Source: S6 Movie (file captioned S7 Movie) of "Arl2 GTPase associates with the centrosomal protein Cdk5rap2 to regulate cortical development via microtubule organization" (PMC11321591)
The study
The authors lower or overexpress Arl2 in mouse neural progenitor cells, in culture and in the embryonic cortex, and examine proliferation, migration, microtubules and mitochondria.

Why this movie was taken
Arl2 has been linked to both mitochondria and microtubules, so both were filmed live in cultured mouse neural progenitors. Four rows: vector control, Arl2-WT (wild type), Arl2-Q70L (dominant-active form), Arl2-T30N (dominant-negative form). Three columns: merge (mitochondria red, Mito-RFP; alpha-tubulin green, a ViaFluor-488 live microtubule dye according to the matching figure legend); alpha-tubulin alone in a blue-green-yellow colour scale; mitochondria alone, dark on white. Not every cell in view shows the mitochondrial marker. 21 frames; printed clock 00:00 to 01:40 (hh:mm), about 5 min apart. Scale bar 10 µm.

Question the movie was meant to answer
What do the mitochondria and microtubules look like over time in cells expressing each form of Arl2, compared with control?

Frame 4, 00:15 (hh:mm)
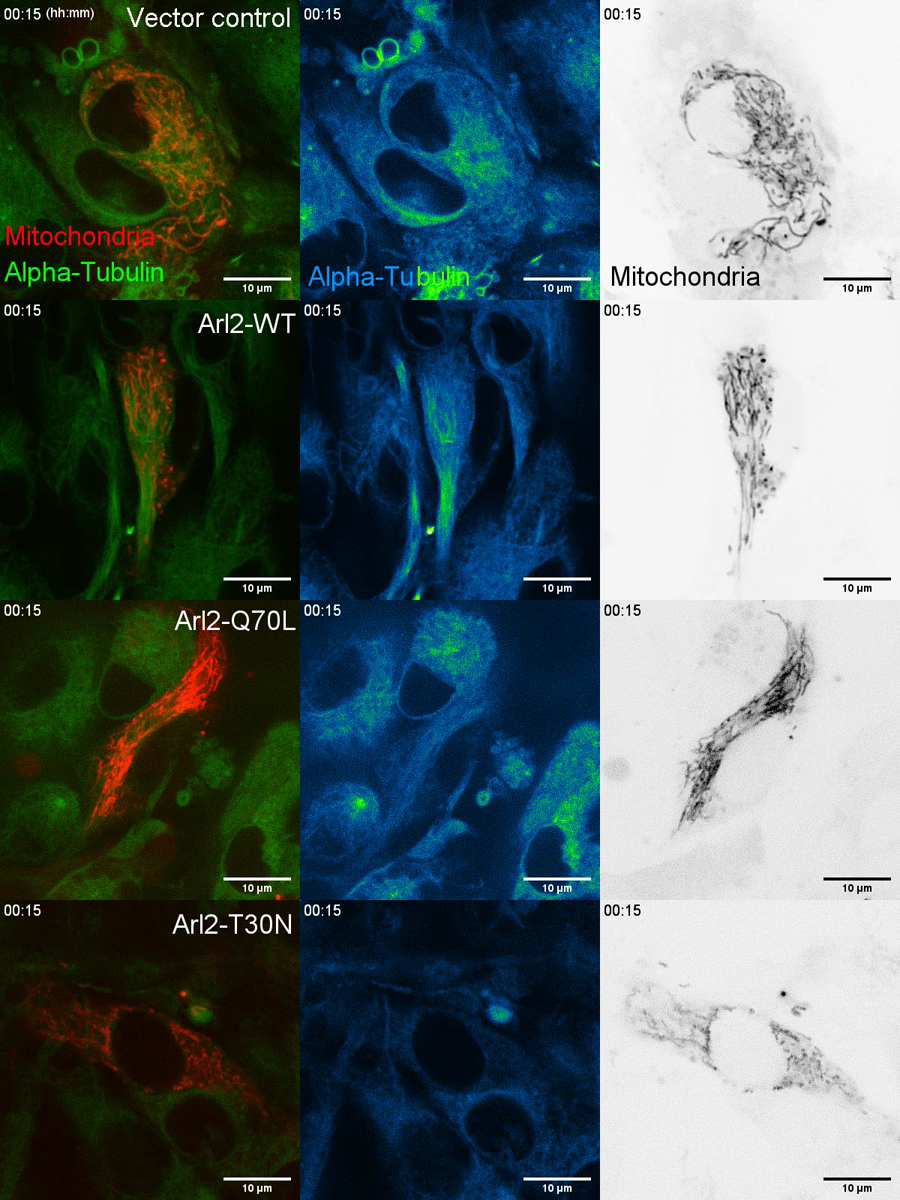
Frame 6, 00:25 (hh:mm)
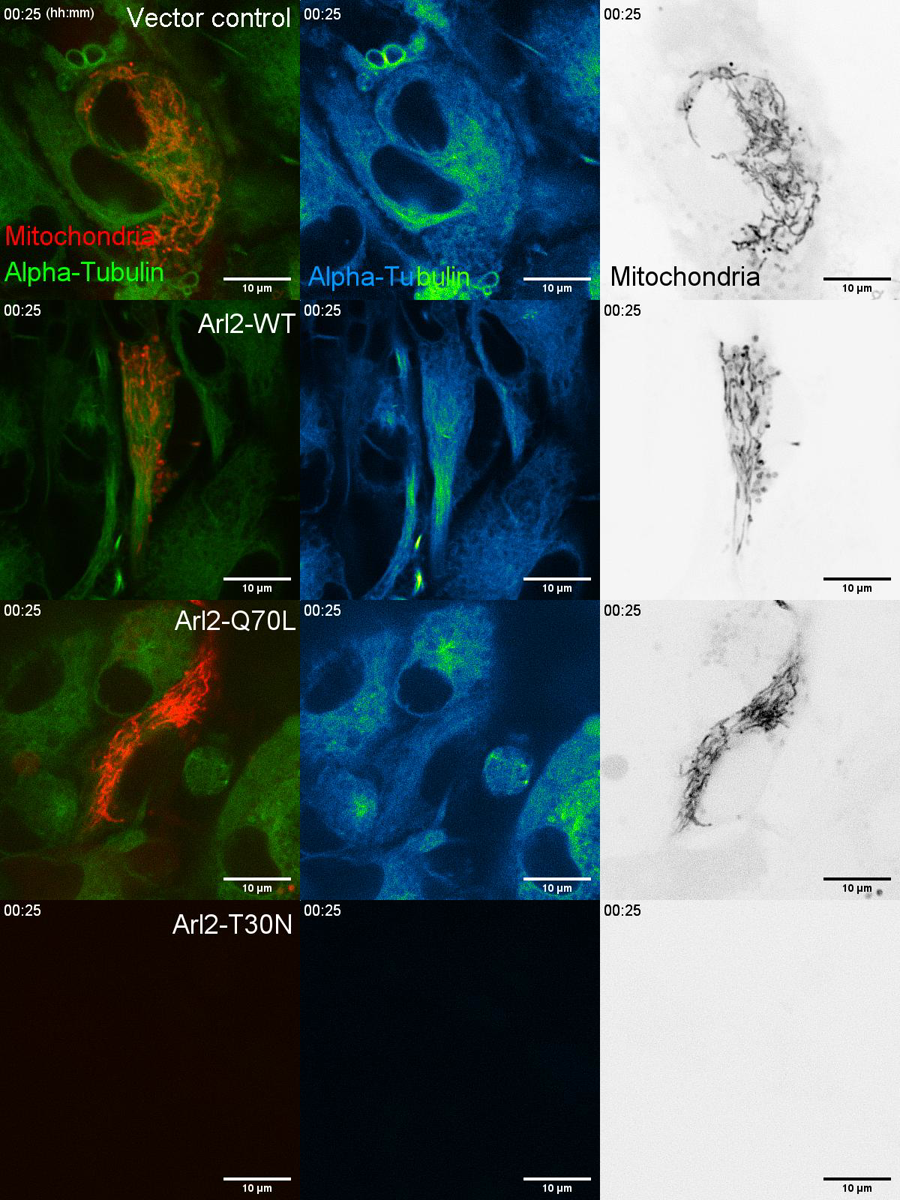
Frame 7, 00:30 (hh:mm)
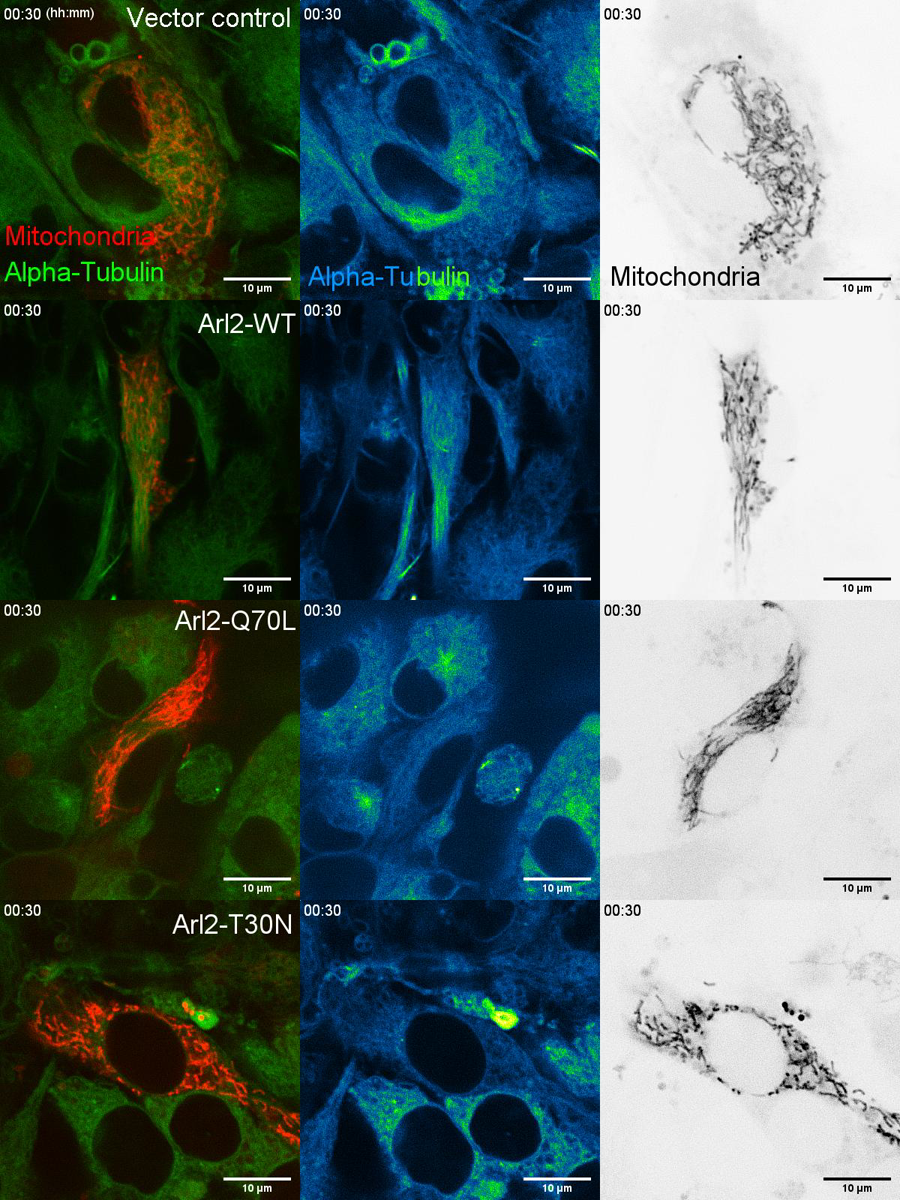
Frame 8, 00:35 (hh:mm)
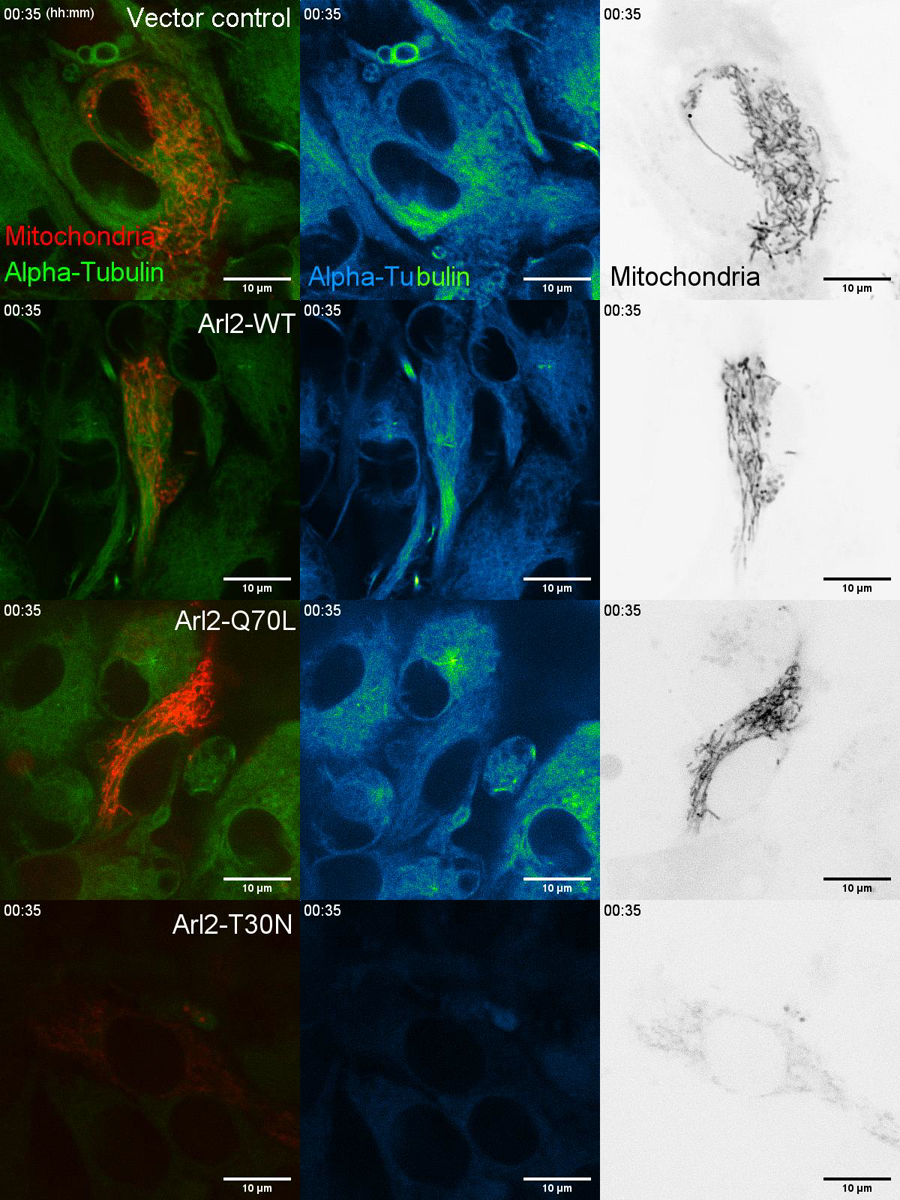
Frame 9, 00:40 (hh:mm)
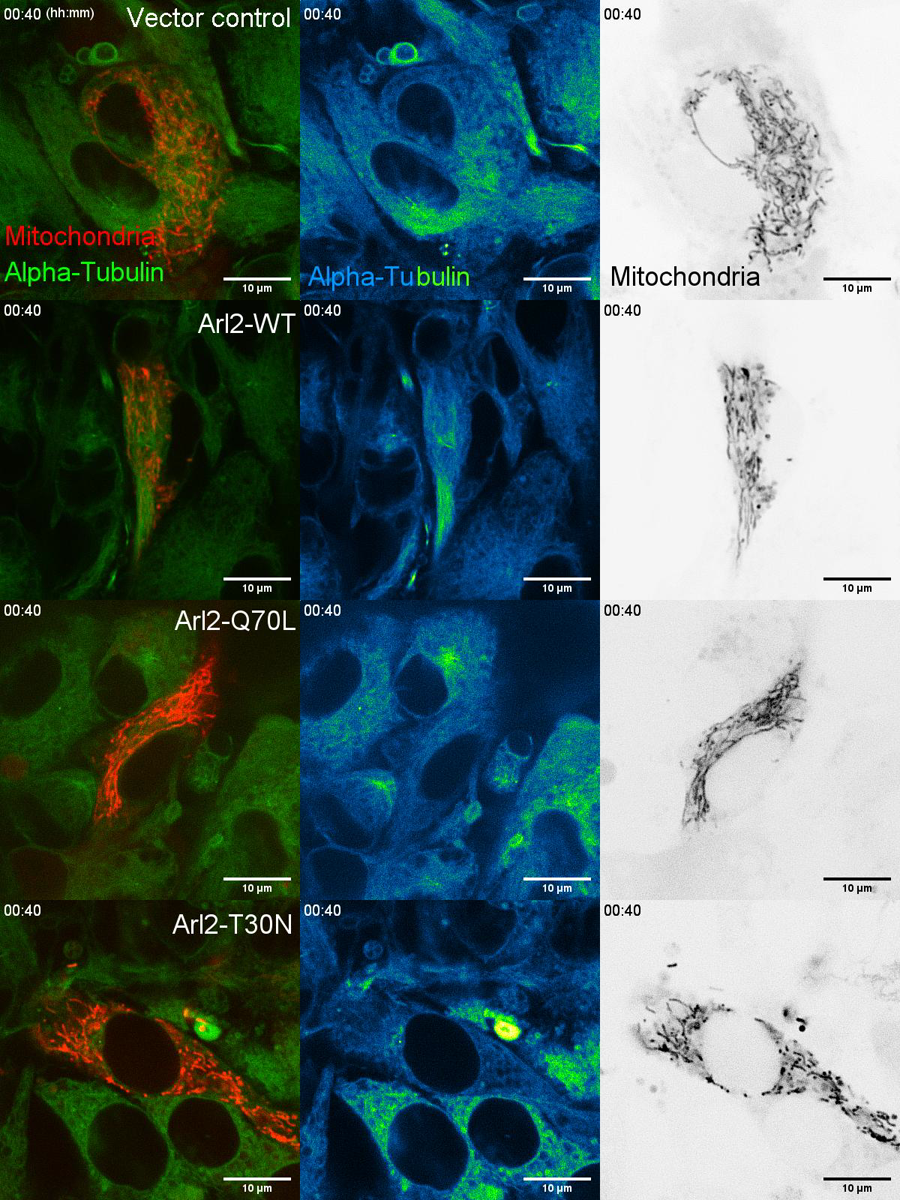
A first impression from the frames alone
A tubulin-containing sphere inflates, carries bright curved filaments at its edge, then collapses within about 35 minutes. Seen: a granular cluster with small rings at 00:15-00:20 becomes a smooth sphere roughly 8 µm across at 00:25-00:30. Bright curved segments and dots lie at its rim. It is oval by 00:35, shrunken with an empty-looking loop on top at 00:40, spiky at 00:45 and nearly gone at 00:50. Known: ordinary membrane blebs swell and retract within minutes and usually hold few microtubules, whereas microtubules confined in a small round compartment bend along its cortex. Inference: this could be a large bleb or rounded process tip whose microtubules coil under the membrane, a cell fragment, or the top of a dying cell. The notes do not mention it.

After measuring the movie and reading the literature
A shape-changing tubulin ball, probably a cell fragment
One tubulin-containing ball about 8 micrometres wide comes into focus between cultured mouse brain progenitor cells, changes from lumpy to round to spiky and disappears within about 35 minutes; it is most likely a cell fragment or bleb, and neither swelling, death, nor any link to Arl2 can be shown.

One object, seen once. The tests that would settle it (z-stack, death marker, DNA, membrane) do not exist in these data, so swelling, collapse and death stay untested.

What is seen: in the Arl2-Q70L row a tubulin-labelled body lies between an unmarked bright cell and the marked cell's nucleus. It is a lumpy cluster with rings at 00:15-00:20, round at 00:25-00:30, oval at 00:35, has a dark outlined hole at 00:40, is spiky at 00:45 and leaves a dot by 00:50. Peak diameter is about 8.7 um. The first reader's description of its looks is good.

The story built on it is weaker. With its lobes, its area is flat over the first three frames and higher in only one of seven; a stricter threshold does give steady growth from 6.1 to 8.3 um. As it shrinks its mean brightness stays constant and its total falls by more than half, as passage out of one optical section would give. Weak signal is near the spot before it is sharp, and a neighbour sharpens over the same period. Still, a smooth rigid ball is unlikely, because lobes come first and a hole and spikes last.

The bright edge strands keep a similar layout for two frames, so they are structure. But against same-size discs of ordinary cytoplasm they stand out in one of five frames in the merge and in none of five in the tubulin panel. They may be ordinary tubulin texture or dye at membrane; coiled microtubules are not shown.

Round tubulin-bearing bodies occur by eye in all three other rows, including vector control and wild-type Arl2, and in two of two testable movies. None repeats the full sequence. The one I measured, a 4 um sphere in the T30N row, stayed the same size for 30 minutes without bright edge spots, which counts against calling this event common. The mitochondrial marker is barely or not above background, so the body cannot be assigned to a Q70L cell.

Best reading, inferred: a cell fragment or the tip of an unmarked, perhaps dying cell, moving through focus. The paper finds caspase-3 in 72% of Q70L and 22% of vector cells. The nearest paper opened describes microtubules re-forming under the membrane of dying cells; another found depolymerised tubulin in apoptotic cells and blebs that form in seconds, which disagrees in part.

The source paper does not report it; its figure of this field is the 00:00 frame. A real but ordinary object, of low interest.

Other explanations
1) Floating unchanging body crossing the focus: 0.15. For: weak signal before, area up then down with constant mean, neighbour sharpening. Against: lobes first, hole and spikes last; a stable T30N sphere shows that a body can be imaged for 30 min with little change. A lumpy rigid body is not excluded.
2) Large bleb or swollen process tip of a living cell with microtubules under its membrane: 0.22. For: S4 T30N f101-105, 1 balloon on a process; a thin process lies beside the object at f8-11. Against: blebs in human stem cells form in 7-8 s and healthy ones lacked microtubules; this lasts about 30 min; no neck seen.
3) Rounded mitotic or arrested cell: 0.04. Against: 8 um v about 10-12 um in S3, no spindle.
4) Display or noise artefact for the object: 0.02. Separate question: rim strands are dye on membrane or vesicles, or ordinary tubulin texture, rather than coiled microtubules: about 0.45, since they are within the range of ordinary cytoplasm and dye rings outline vacuoles in control.
5) Specific Arl2-Q70L effect: 0.02. One unmarked object; tubulin-bearing round bodies in 3 of 3 other rows, by eye.

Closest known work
PMC5713361 (opened in passages), nearest: review of the apoptotic cytoskeleton. Same: microtubules re-form beneath the plasma membrane late in apoptosis, take part in dispersing cell fragments; blebs can travel away. Differs: no neural progenitor time-lapse of a single fragment in the passages read.
PMC6414319 (opened in passages): dynamic and apoptotic blebs in human stem cells. Same: blebs swell and retract, tubulin stained. Differs: formed in 7-8 s; dynamic blebs lack microtubules, apoptotic cells had depolymerised tubulin - this speaks against assembled microtubules in a dying fragment.
PMC4552846 (abstract only): anucleate Dictyostelium fragments bleb; no coiled microtubules in the abstract.
PMC11321591 (source, opened in passages): reports cell death, not this structure.
Left as new: only one uncontrolled example in this cell type.

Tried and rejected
Simple threshold merged or lost the body in f5, f9, f10; seeded watershed used. Nucleus area as a focus gauge missed the marked nucleus in several frames, so no z-drift figure is claimed. Rim-v-core mean did not show rim enrichment. Brightest-pixel edge distance is a weak shift (0.8-0.9 v 0.9-1.2 um, f6-8) and not relied on. The 'haze' maxima of a check picked up the neighbour cell and were discarded. My first report leaned on robust SD values (4.9, 7.8) of the f7 spots; a cytoplasm null weakened this. The T30N lookalike in a check was measured in the merge panel, where the printed label may overlap (max 6-16); redone in the label-free tubulin panel (max 1.9-2.6). The tubulin-panel colour scale is monotonic but not linear. Literature searches found no matching progenitor case.

